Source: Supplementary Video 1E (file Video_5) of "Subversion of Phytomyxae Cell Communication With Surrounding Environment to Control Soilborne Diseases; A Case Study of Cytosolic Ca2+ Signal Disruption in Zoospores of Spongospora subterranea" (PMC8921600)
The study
The authors treat zoospores of Spongospora subterranea, the soilborne organism that causes powdery scab of potato, with compounds that interfere with Ca2+ signalling, and test swimming, chemotaxis, root attachment and root infection.

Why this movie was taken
It is one of three replicate recordings, each of a different zoospore, in 5 µM trifluoperazine (a calmodulin antagonist), to compare with zoospores in deionised water. Zoospores had about 10 min in the solution, then were placed in a covered chamber about 0.18 mm deep. Single panel, phase contrast light microscopy, 400× magnification, no fluorescent marker. One zoospore was brought into focus for each recording; nothing in the frames marks which object it is. The paper describes zoospores as spherical to ovoid, about 4.8 µm across, with one short and one long flagellum. Recorded at 59.94 frames per second; clips for tracking were standardised to 30 s, but this file's playback timing is not stated. No clock or scale bar.

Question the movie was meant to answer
How, if at all, does a zoospore move in this solution, and along what kind of path?

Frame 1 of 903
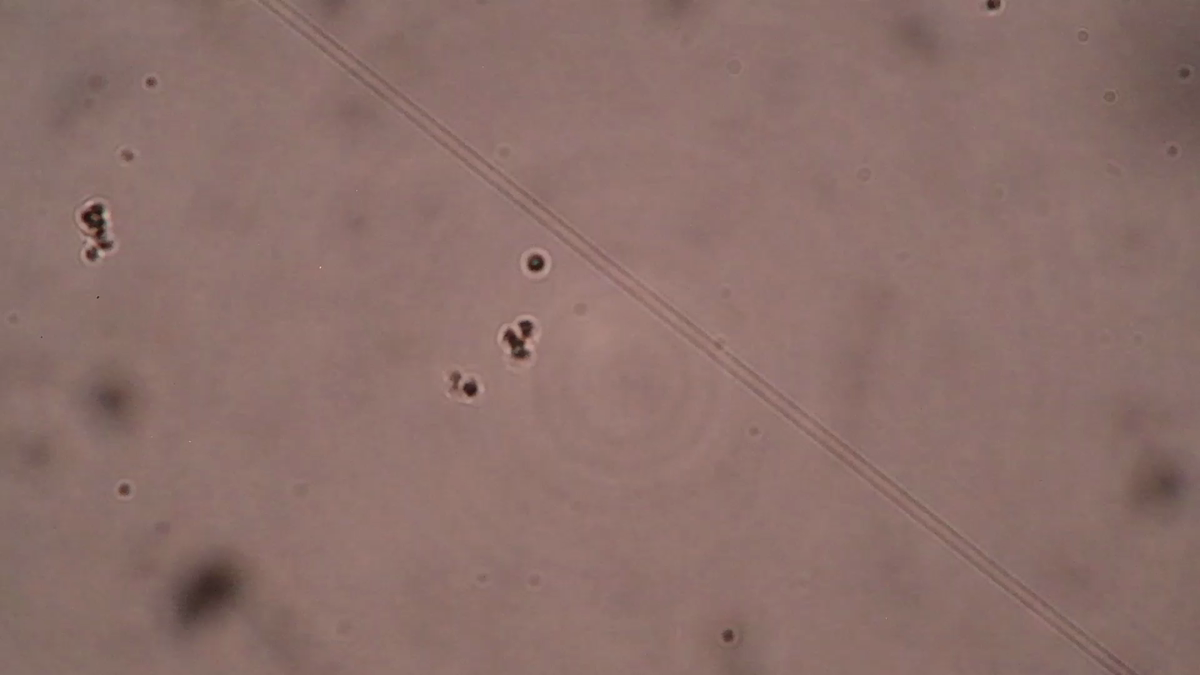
Spongospora subterranea, a plasmodiophorid parasite, reaches potato roots as a small wall-less zoospore that must swim through soil water on its own energy reserves. Two unequal flagella drive it: dynein motors slide the microtubules of each axoneme to make the shaft bend. In other flagellates, Ca2+ acting through calmodulin and related sensors adjusts beat shape and the balance between flagella, and so sets speed and turning. Trifluoperazine blocks calmodulin, so this recording probably asks whether a treated zoospore can still swim and steer; the drug assignment rests on file order.

The best candidate zoospore is the single round, smooth-edged, phase-dark body with an even bright halo, lying beside a small cluster of irregular dark bodies. Its compact outline fits an intact cell about 10 min into treatment, without obvious swelling or lysis. Neither flagellum is resolved, so a flagellated swimmer cannot yet be told from a cell that has rounded up and encysted. The clusters could be resting-spore fragments or inoculum debris, and blurred bodies lie at other depths. The straight double line is probably a scratch or fibre. One frame cannot show motility; displacement against these clusters will be the test, with shared drift indicating flow rather than swimming.

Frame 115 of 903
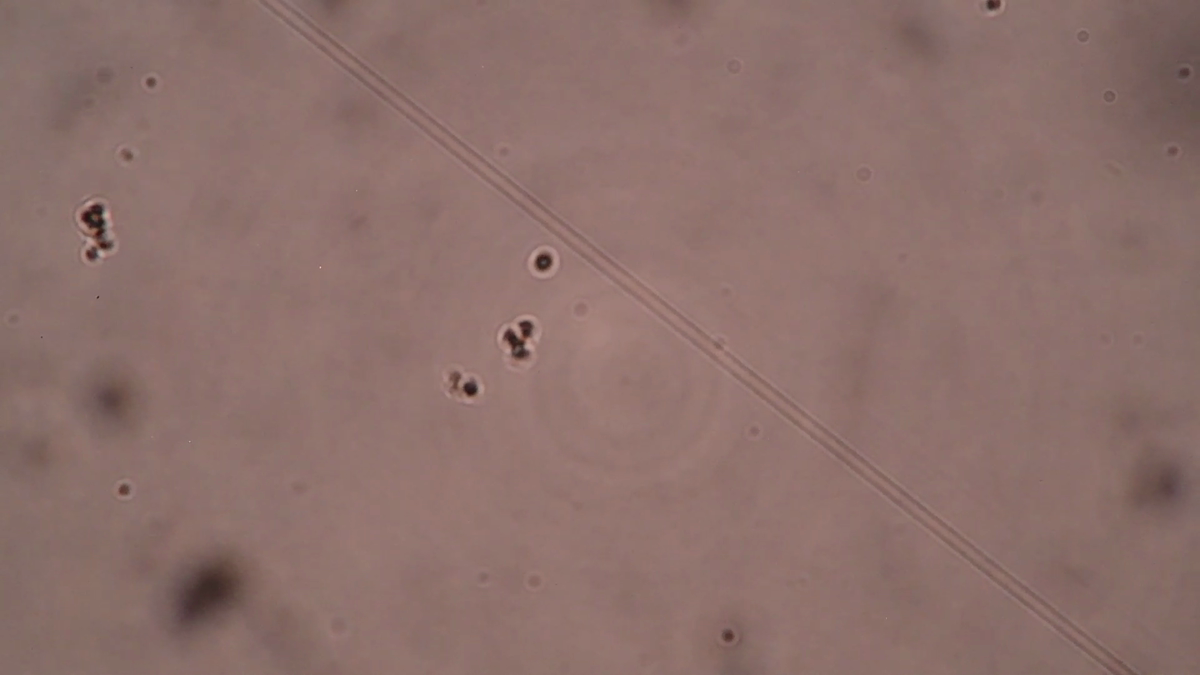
The zoospore is alive and moving under its own power, but it is barely getting anywhere. Between frames 1 and 115 it slides along the double line, rounds the far side of its patch in one broad arc and cuts back through the middle. It then makes a second out-and-back excursion on the side away from the cluster, and ends about 0.4 of a diameter from its start, closer to the line. It covers about five diameters of path yet never gets more than about 0.6 of a diameter from its start, while the clusters stay fixed, so this is not flow. If the 903 frames span 30 s, that is roughly 6 µm/s. These swings are too large and quick for Brownian motion of a roughly 5 µm cell, which weakens the earlier idea of an encysted cell.

At least one flagellum is therefore probably still beating, although neither is resolved. Impaired calmodulin control could leave dynein generating force while the two flagella beat out of balance, turning thrust into local excursions instead of forward travel. A flagellum stuck to the glass would also confine the cell. The first arc does not repeat, so there is no settled orbit yet, and one cell cannot attribute the behaviour to the drug.

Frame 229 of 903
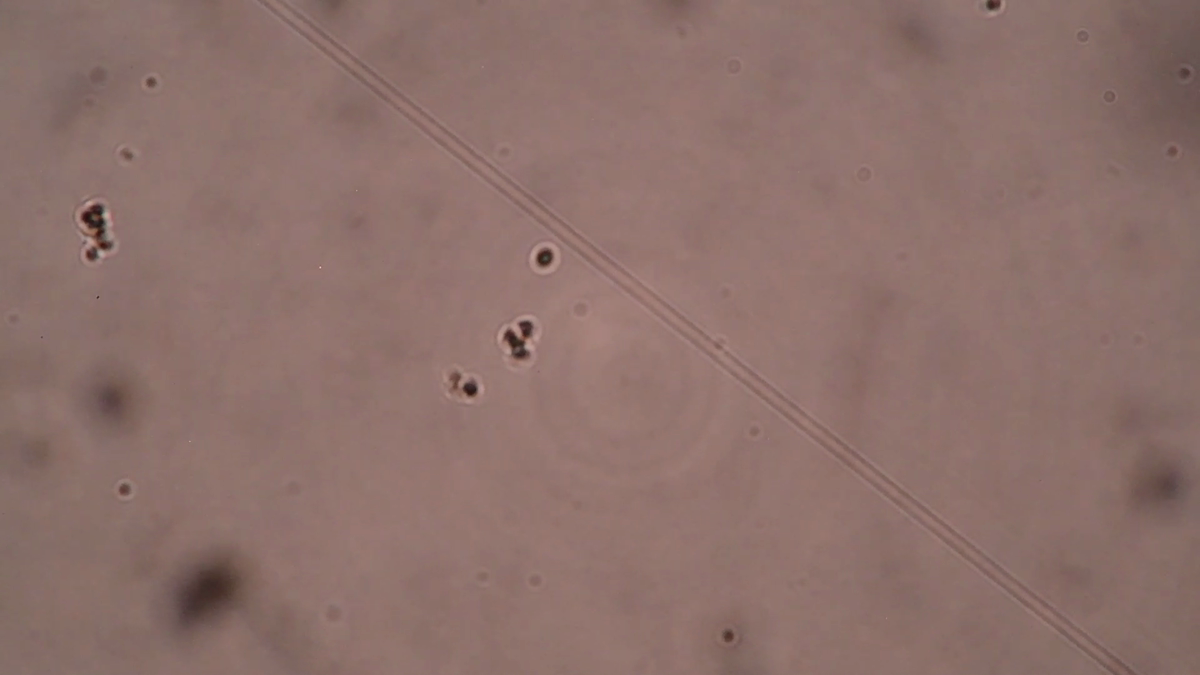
The zoospore keeps its motility but still gains no ground. It swings away from the double line and toward the neighbouring cluster, reaching about 0.9 of a diameter from its start near frame 145, then darts partway back by 157. Until about 199 it stays within roughly a third of a diameter, but it does not rest: it traces small tight loops, turning the same way about twice. It then shoots out along the double line by 211 and returns, finishing only about a quarter of a diameter from its start, while the clusters stay put.

The flagella therefore seem to go on pushing even where the cell looks parked, with torque turning it too tightly to travel. The body is slightly oval at first, rounder with its brightest pale centre while it loops, and oval with a dimmer centre at the end, suggesting that an ovoid cell is rolling or tilting as it moves, although a small height change could contribute.

Repeated confinement to one patch fits either unbalanced flagellar beating, perhaps from impaired calmodulin signalling, or a flagellum tethered to the glass. The slight net shift does not yet rule out tethering.

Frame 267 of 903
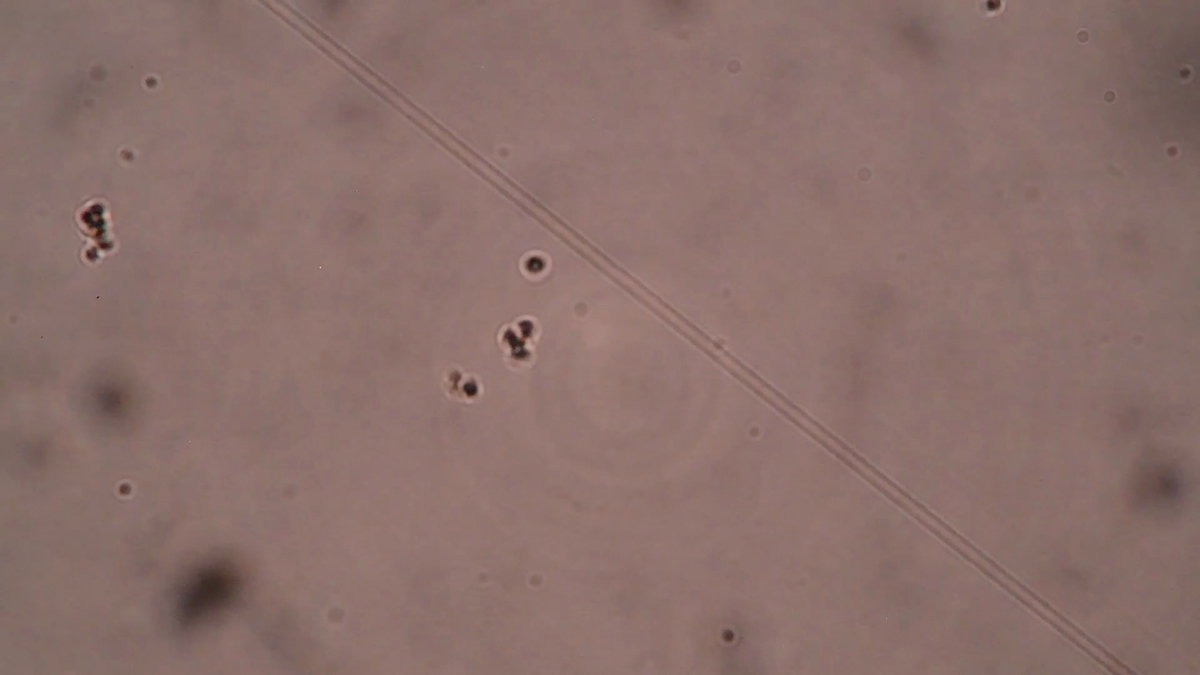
The zoospore keeps jerking within the same patch, and the movement now looks uneven rather than a steady orbit. It holds nearly still until about frame 239, then runs away from the double line and toward the cluster, covering about half a diameter by 249 and nearly 0.9 by 261. It is drawn partly back by frame 267, ending about two-thirds of a diameter from where it began while the clusters stay put.

The body also appears to reorient: it is oval with a dark centre during the early lull, rounder with a pale centre by 249, and dark-centred again at the far end of the run. This supports rolling of an ovoid cell. Such quick turning is more than thermal motion should give a 5 µm body, so flagellar torque is probably acting even when displacement is small.

Intermittent or poorly coordinated beating fits this pattern, but so does a cell tugging on a tethered flagellum; the run and return does not separate them. Calmodulin inhibition remains only a possible cause.

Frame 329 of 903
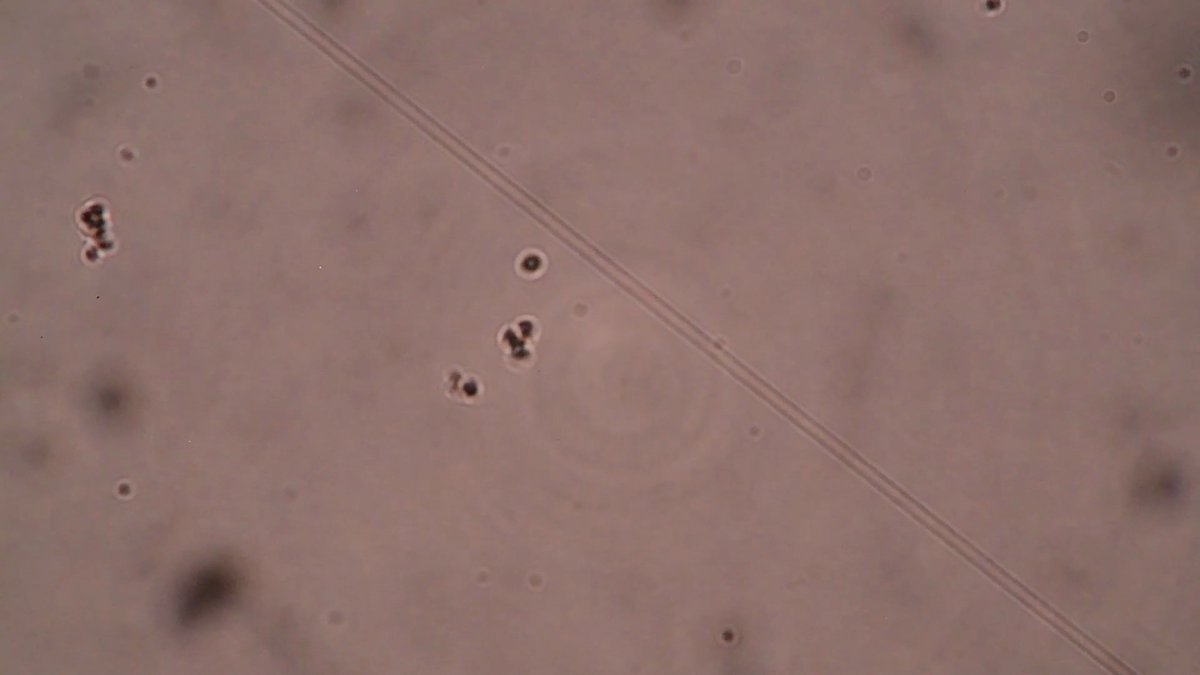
The zoospore makes out-and-back excursions again, so its motor is still working but the thrust does not carry it away. It first shuttles about a fifth of a diameter out and back by frame 281. It then slides mostly parallel to the double line, reaching about half a diameter by 293, and snaps back between 295 and 301. It pauses near its starting place and drifts a little to the other side by 329, ending only about a fifth of a diameter from where it started.

Body orientation changes with position. The cell is clearly oval with a dark centre at the far end of the excursion, then rounder with a pale centre after it returns, much like the pairing in the previous interval. An ovoid cell pivoting on a held flagellum could do this, and so could a free cell turning in a tight orbit under unbalanced beating. The return is quicker than the outward slide, as a stretched tether would recoil, but a reversed push could do the same. Two swings do not establish a cycle, and a calmodulin effect remains a guess, since tethering would look similar without any drug.

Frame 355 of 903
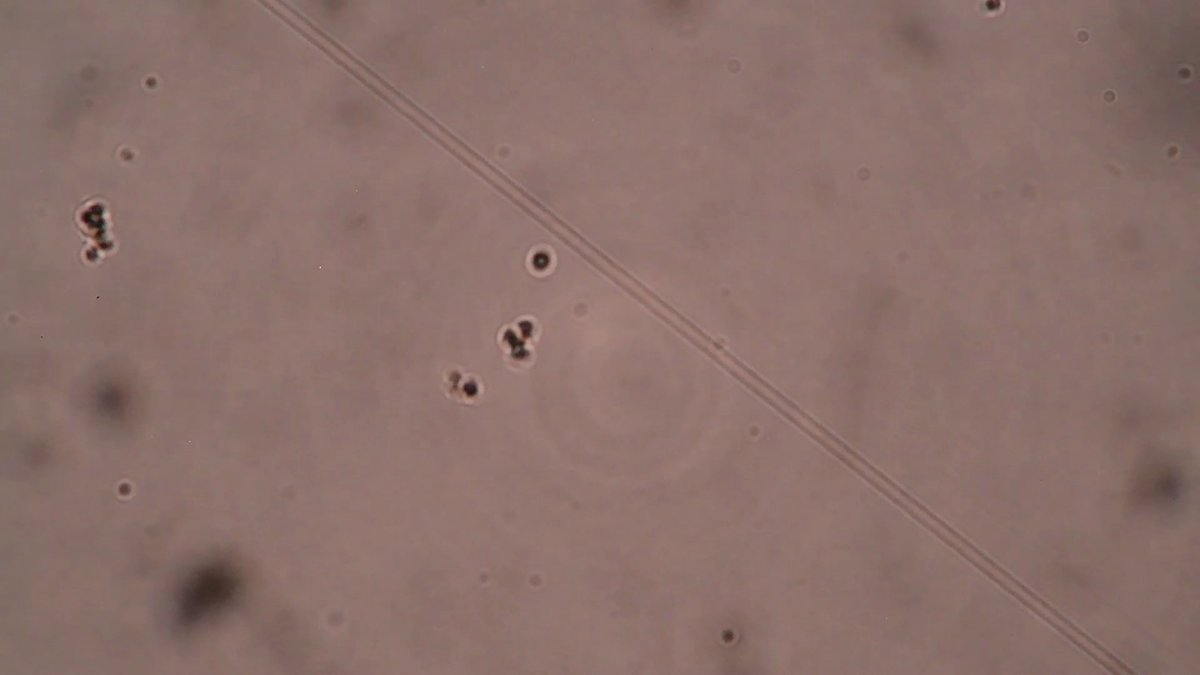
The zoospore swings back toward the double line, so its flagellar drive is still working, but again it only moves the cell within the same small patch. Between frames 329 and 355 it travels about 0.6 of a body diameter along a shallow arc. Most of this comes early: it moves about 0.4 of a diameter toward the line and away from the cluster by frame 339, slows until about 345, then bends to creep along the line and slackens again by 355. The clusters stay fixed, so flow did not carry it. Movement that starts strongly, fades and resumes on a new heading probably reflects thrust that varies as the cell rolls.

The body is oval and tilted at the start, away from the line, and rounder with a pale centre once nearer to it. This reverses the link between shape and position I suggested at frame 329, so that link no longer supports a rigid pivot on a held flagellum. Rolling partly independent of position fits a free cell with poorly balanced beating, or one on a slack tether. Whether a calmodulin block is the cause remains unresolved.

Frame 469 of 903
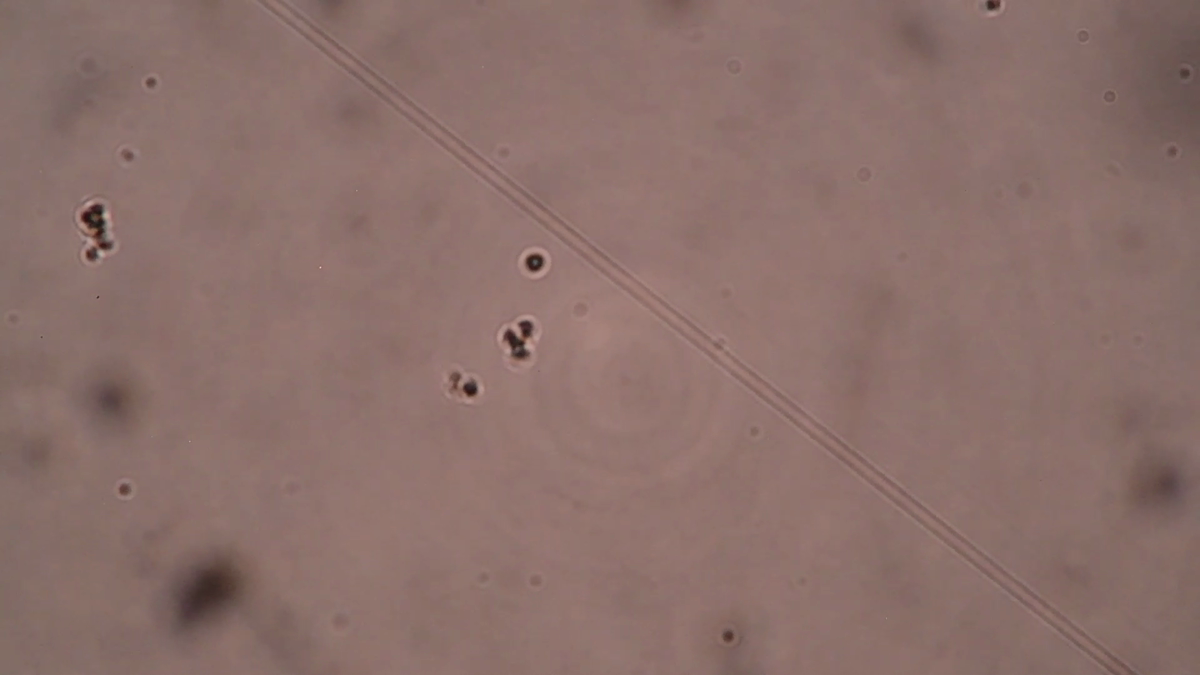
The zoospore alternates quiet spells with bursts of movement, and still no burst carries it off its patch. It steps about a third of a diameter away from the cluster by about frame 365 and stays there to 413. It then dashes back past its starting place, overshooting by about 0.3 of a diameter at 423, hovers, and jumps on by about 0.6 of a diameter by 445, mostly away from the double line. By 469 it has recovered roughly half of that distance, ending about 0.4 of a diameter from its frame 355 position.

In the lull the body keeps the same tilted oval outline. Over short times it jitters only as much as a passive body of its size should, and over half a second it spreads less. In-plane thrust has therefore probably stopped, and something may be holding the cell lightly in place. The body is rounder with a pale centre once movement resumes, so the cell probably rolled.

Bursts and rests suggest intermittent flagellar beating rather than steady circling. A cell held even at rest favours some attachment, though the lull is short, and trifluoperazine's role cannot be judged from this cell alone.

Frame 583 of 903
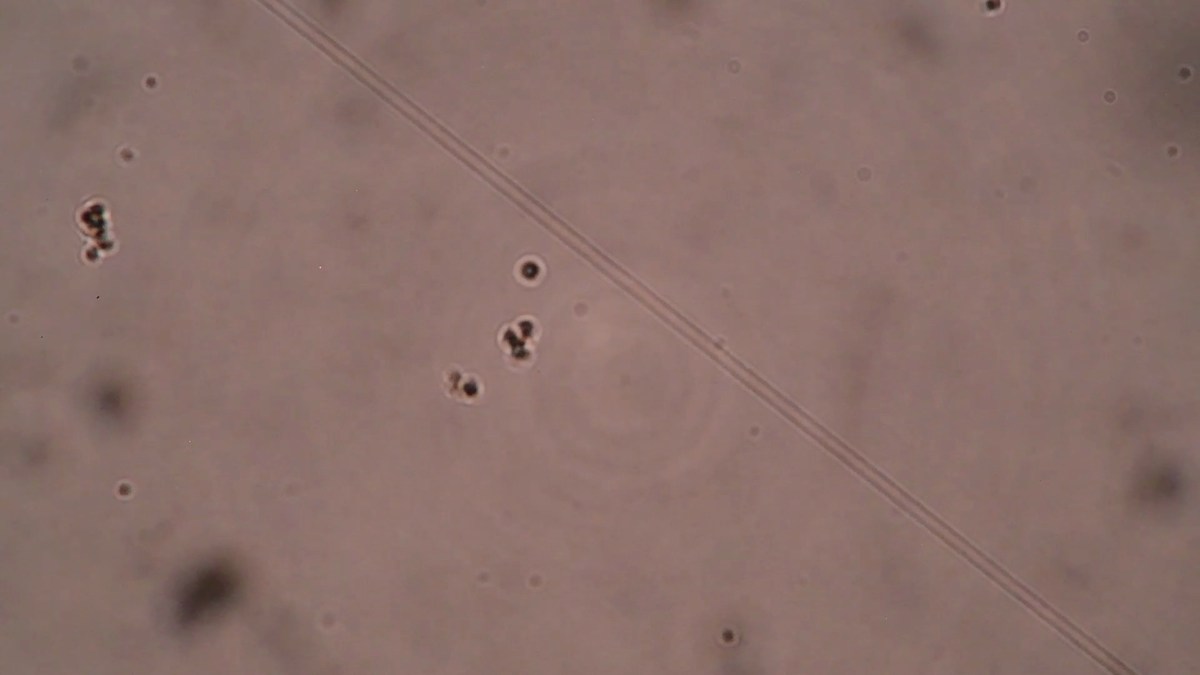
The zoospore's drive changes pace here: a slow creep gives way to one of its quickest jumps so far, but it still does not swim away. From 469 to 526 it creeps about three-quarters of a diameter along a curved path that runs mostly parallel to the double line, and slows by 545. It then shoots back almost a full diameter by 561, from one edge of its patch across to the other. From there it sweeps round toward the neighbouring cluster by 577 and turns again, ending about half a diameter from its start while the cluster stays fixed. If the file spans 30 s, the jump averages about 9 µm/s, against 2 µm/s for the creep.

A cell this small does not coast in water, so the creep and the jump each probably needed a force acting at the time. The drive therefore seems to vary in strength and direction, not simply switch on and off as bursts and rests implied. Recoil of a stretched tether should carry the cell only toward the middle of its range. This jump crosses to the far side, so flagellar thrust probably powered it. Weak calmodulin control would fit, but remains a guess.

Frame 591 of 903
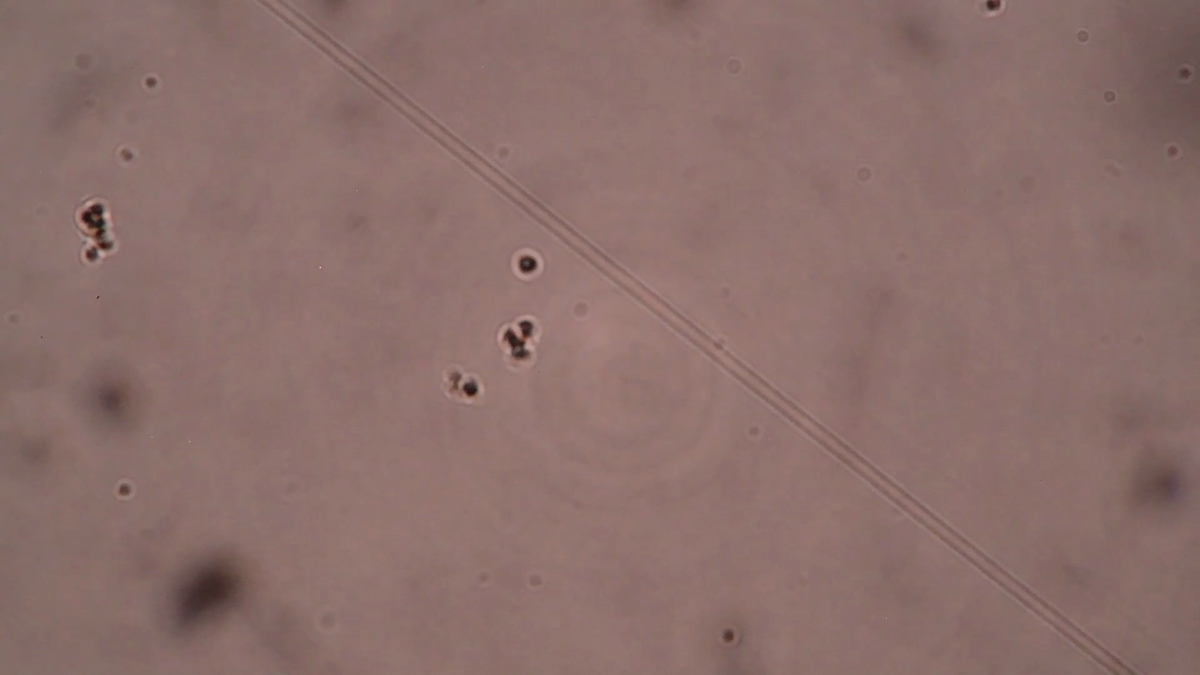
The zoospore's drive has reversed again, and the cell now backs away from the neighbouring cluster instead of continuing toward it. Between frames 583 and 591 it slides roughly 0.4 of a diameter, mostly parallel to the double line and slightly closer to it, while the clusters stay fixed. The small steps all go the same way, starting slowly and then quickening, so here the cell is pushed or pulled smoothly, with no sign of a whole turn hidden between samples.

The body stays round with a pale centre, so it can translate without obvious rolling. The slide keeps about the same distance from the middle of the patch the cell has visited, following its edge. A relaxing tether would draw the cell inward and move it fastest at the start, so it fits poorly. Weak thrust from flagella that still beat fits better, either in a freely turning cell or in one swinging round on a taut tether. Eight frames cannot separate these, or show whether impaired calmodulin signalling is involved.

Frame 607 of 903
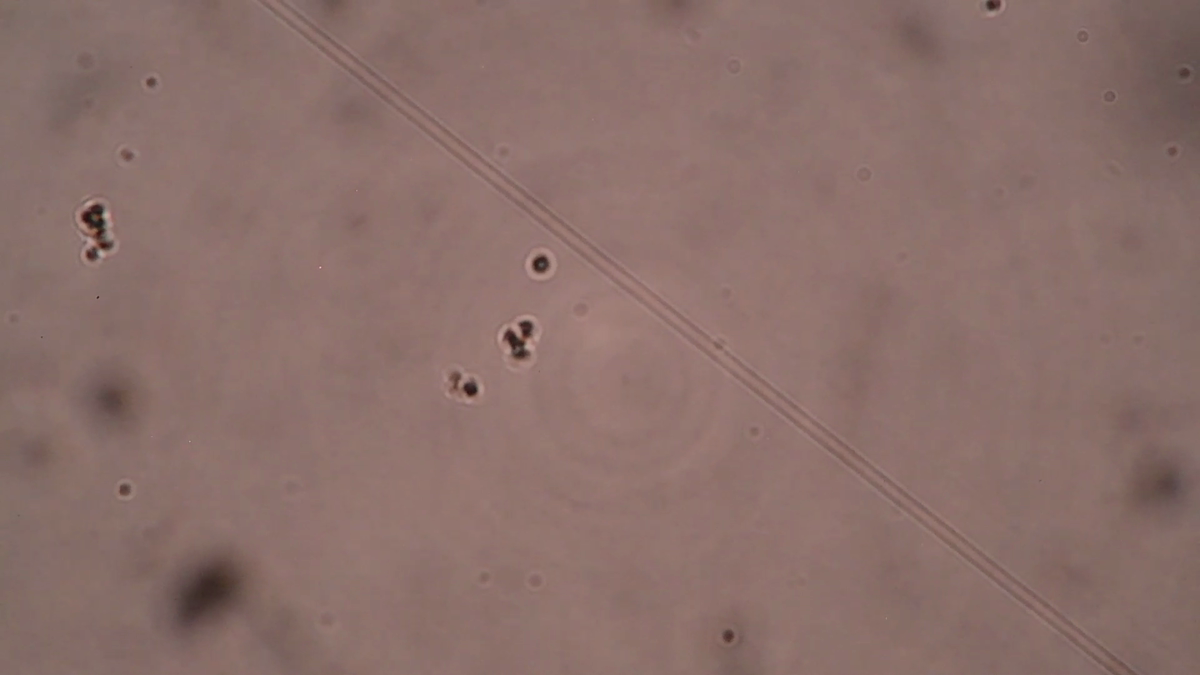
The zoospore's net drive turns sharply: the slide away from the cluster fades out and the cell now heads obliquely toward the double line. It covers about 0.7 of a diameter by frame 607, moving little at first, then taking most of the distance between 595 and 604. The path bows slightly toward the cluster and back, while the clusters stay fixed.

If the file plays in real time at 30 to 60 frames per second and the body is about 4.8 µm across, the cell averages roughly 6 to 13 µm/s. That is well above thermal motion over so short a time, but slow beside freely swimming Phytophthora infestans zoospores, which run at about 114 µm/s [PMC11554144].

The run goes from the edge of the patch back toward its middle, as a tether's recoil would, but recoil should start fast and fade, whereas this run picks up after a slow start. Beating flagella are therefore probably redirecting the cell. The body stays round with a pale centre throughout. A loose tether still remains possible, and any calmodulin effect is unproven.

